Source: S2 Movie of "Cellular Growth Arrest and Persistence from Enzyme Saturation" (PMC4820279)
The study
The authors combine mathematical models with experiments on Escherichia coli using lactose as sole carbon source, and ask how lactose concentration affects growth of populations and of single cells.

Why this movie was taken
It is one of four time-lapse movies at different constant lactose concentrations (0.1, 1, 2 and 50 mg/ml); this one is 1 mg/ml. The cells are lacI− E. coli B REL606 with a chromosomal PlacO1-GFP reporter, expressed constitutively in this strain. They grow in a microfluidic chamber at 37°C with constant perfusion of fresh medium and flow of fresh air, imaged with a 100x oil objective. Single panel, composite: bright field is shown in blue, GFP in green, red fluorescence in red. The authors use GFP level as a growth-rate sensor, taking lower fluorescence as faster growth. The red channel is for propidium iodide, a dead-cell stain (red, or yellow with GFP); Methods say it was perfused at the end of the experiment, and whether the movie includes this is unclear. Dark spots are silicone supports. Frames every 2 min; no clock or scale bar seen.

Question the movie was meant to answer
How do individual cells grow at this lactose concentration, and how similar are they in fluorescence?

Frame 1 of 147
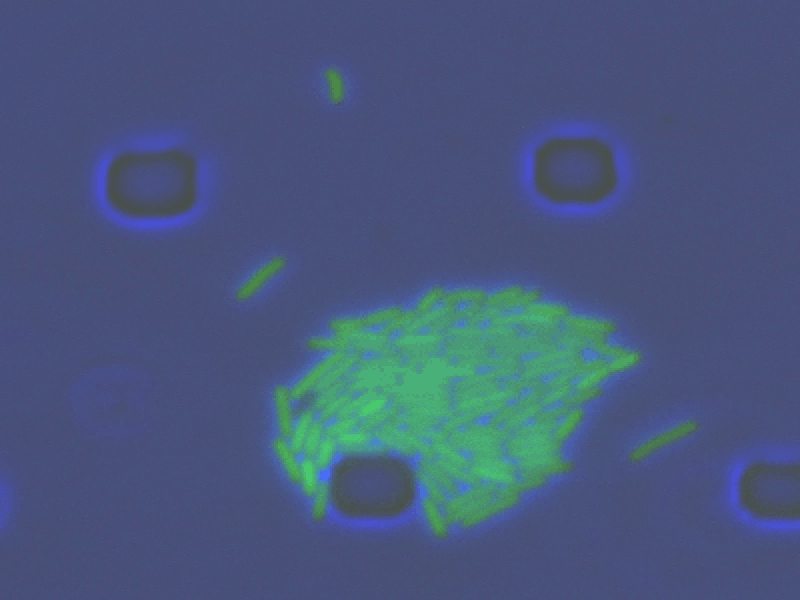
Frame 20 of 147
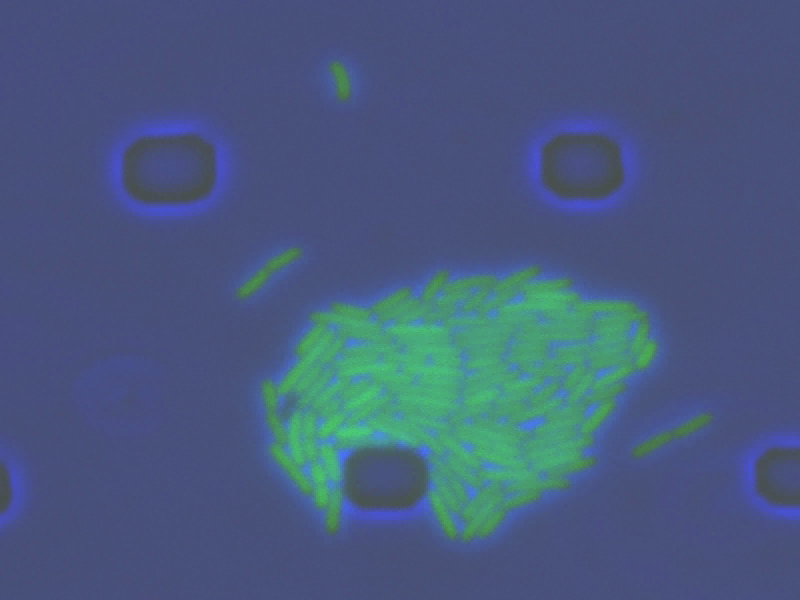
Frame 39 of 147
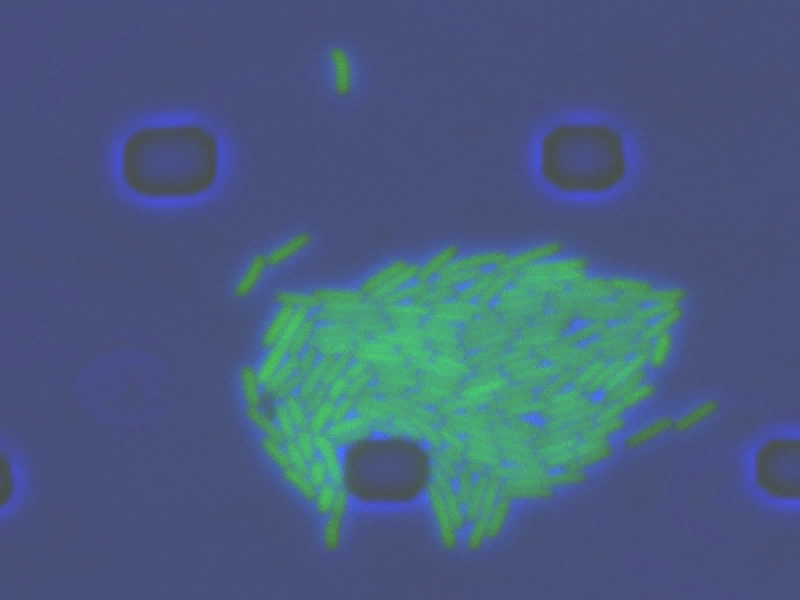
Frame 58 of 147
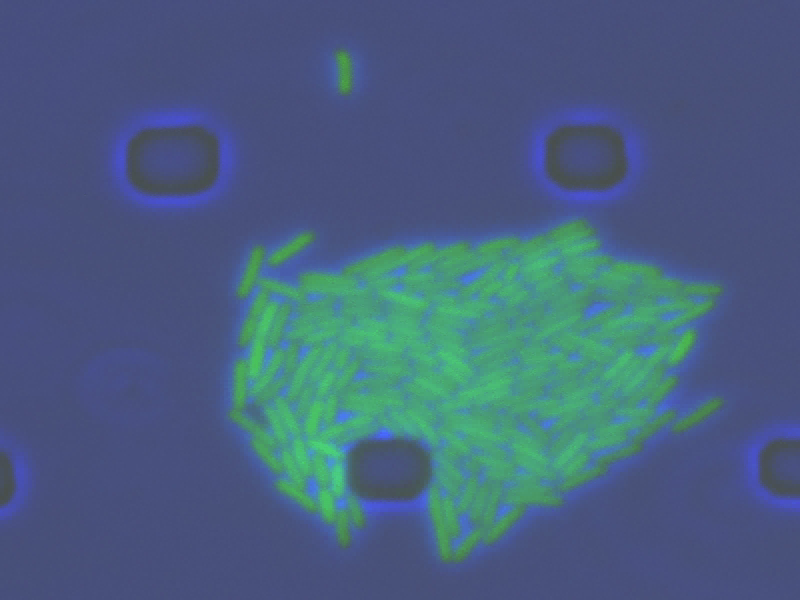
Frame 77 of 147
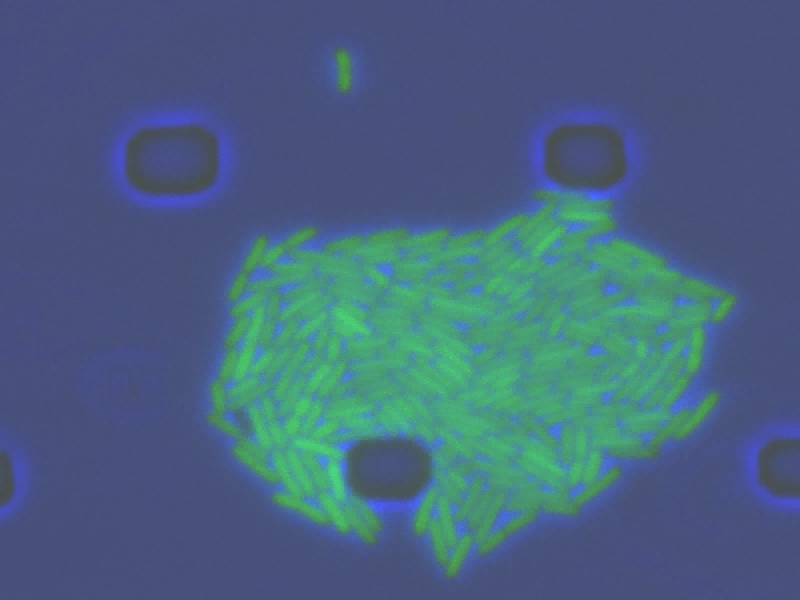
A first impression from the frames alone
An isolated cell slows, stops elongating and fades, yet keeps out propidium iodide. Seen: this cell lengthens slightly until about 96-100 min, then does not lengthen or pinch for the remaining three hours, while the colony keeps growing under the same perfusion. Its GFP rises by about a fifth as it slows, then fades modestly after about 226 min, and it does not stain when the dye arrives. Established: stable GFP builds up when dilution slows, and an intact membrane keeps the dye out. Inference: growth stopped first and reporter synthesis failed or dropped later, so the cell passed from a slow, bright state to an arrested, dimming one with its membrane intact. At constant lactose and without LacI, neither sugar shortage nor repressor switching explains this easily. If arrested cells dim, low GFP could be misread as fast growth.

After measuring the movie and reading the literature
Lone bacterium stops growing, shortens abruptly, then dims
One lone E. coli cell on constant lactose grows about 40% longer, then appears to shorten by several percent within two to four minutes and does not grow for the remaining three hours, while it slowly loses fluorescence and shows no clear uptake of a dead-cell dye.

What could not be tested comes first. These files cannot show membrane potential, turgor, recovery or a bleaching rate, and everything below rests on 1 cell. Two other cells solitary at the start divided; none of 43 isolated tracks in the three other movies gave a clean repeat of the step, though crowded cells were not searchable.

What is seen is a true arrest. The cell lengthened about 40% in 98 minutes, slowing from an average 0.225 to about 0.125 per hour at the end. Mean GFP rose about 23% and total GFP about 70%, as expected when a stable reporter is diluted less. After frame 50 it never grew again, while the colony doubled in area.

Between frames 49 and 51 it also appeared to shorten. The step is 4.3 to 6.9% by three length measures, each beyond anything else in the track, and the field was steady. I first read this as loss of turgor. That is now only a lean. The cell also turned, shifted about 3 pixels, retracted mainly at one pole, rebounded in part, and lost some halo two frames after the window. A growing cell at 0.1 mg/ml shortened more in appearance as it moved, without arrest. Against tilting, both poles stayed bright and sharp and the cell stayed dark in bright field.

The fade is 21%, at 0.089 per hour from the moment of arrest; a later break at 226 minutes is not favoured. So the first reader's sequence, growth first and synthesis later, is unsupported. Little net synthesis plus bleaching is the simplest view, but two other slow or non-elongating cells dimmed at about 0.28 and 0.13 per hour, so equal bleaching is not shown.

Dye reached the field at about frame 138 and lit one object strongly. This cell rose about one grey level, perhaps half a level more than the colony: not clear staining, and not proof of life.

The source paper already claims that single cells on lactose enter growth arrest, and its supplement says such cells are apparent in the movies. 'Nothing explains this easily' is therefore too strong, although the cause was not tested here. Fig 3 and the passages read do not show the course of one arrest. Partial GFP loss in dark cells after osmotic shock and halted, shrinking cells under LL-37 are known. What is left is one detailed case of a known kind.

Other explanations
(1) The cell tips or re-seats in the chamber as or just after it stops, making the step partly or wholly a projection effect: about 35%. For: turn, 3 px shift, one-sided retraction, rebound, halo drop, and apparent length changes in moving cells elsewhere. Against: both poles stay equally bright and sharp, darkness unchanged. It explains the step, not the arrest.
(2) Brief local leak that reseals: about 15%. For: GFP and area fall together. Against: GFP step is only about 2 sd, no bleb seen; dye came 3 h later.
(3) Field-wide focus, scale or osmotic artefact at frame 50: under 5%.
(4) The first reader's two-stage order, growth stops and synthesis fails later: about 10%; no later break in the fade, though a small change could be missed.
(5) GFP degradation, leakage or acid quenching instead of bleaching for the fade: about 40% together; not separable here.
(6) A long reversible pause: not excluded beyond 3 h.

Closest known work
Nearest: PMC4820279 (source, opened): same strain, device and movie; growth arrest of single cells is its claim. Left as new: the time course of one arrest, namely slowing, apparent abrupt shortening and immediate dimming.
PMC3869158 (opened by keyword): after imposed hypo-osmotic shock some channel-mutant E. coli lose GFP yet stay phase dark, and retained GFP then decays slowly as by bleaching. Differs: imposed shock, not a spontaneous arrest.
PMC6338858 (opened by keyword): LL-37 stops E. coli growth within 2 min, length then shrinks gradually, growth never recovers. Differs: added peptide, gradual shrinkage, dye enters.
PMC5369309 (opened; no match for death, arrest or shrinkage).
PMC3640066 and PMC13639054 (search abstracts only): arrest on sugar exhaustion or starvation; differ because here one cell stops under constant feeding.

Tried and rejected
Field-wide artefact at frame 50: rejected. Break in the fade at 226 min: not favoured. Single-frame GFP values: not used, since flicker follows bright-field contrast (r = 0.73). Search for abrupt length drops: length halvings were taken as divisions without viewing each. Four smaller drops were followed: 2 mg/ml frame 40 is a bright cell that keeps rotating (viewed); 2 mg/ml near frame 192 is a merged or switched object; 0.1 mg/ml frame 83 is a length fall with width and GFP up and growth continuing; 50 mg/ml frame 22 is fluctuating length (numbers only). None is a clean repeat; the third shows that apparent shortening need not mean arrest. Bleaching control attempts failed: the bright 2 mg/ml edge cell is truncated, its mean falls (120 to 86) while its visible total stays near 31,000-32,000; the rotating bright cell falls from 65,400 to 46,100 in 38 frames; the 50 mg/ml cell falls from 26,100 to 15,900 in 112 frames but lengthens about 13% and its background rises. My earlier statement that a blind search singled out the event is withdrawn: this movie yielded only one track.

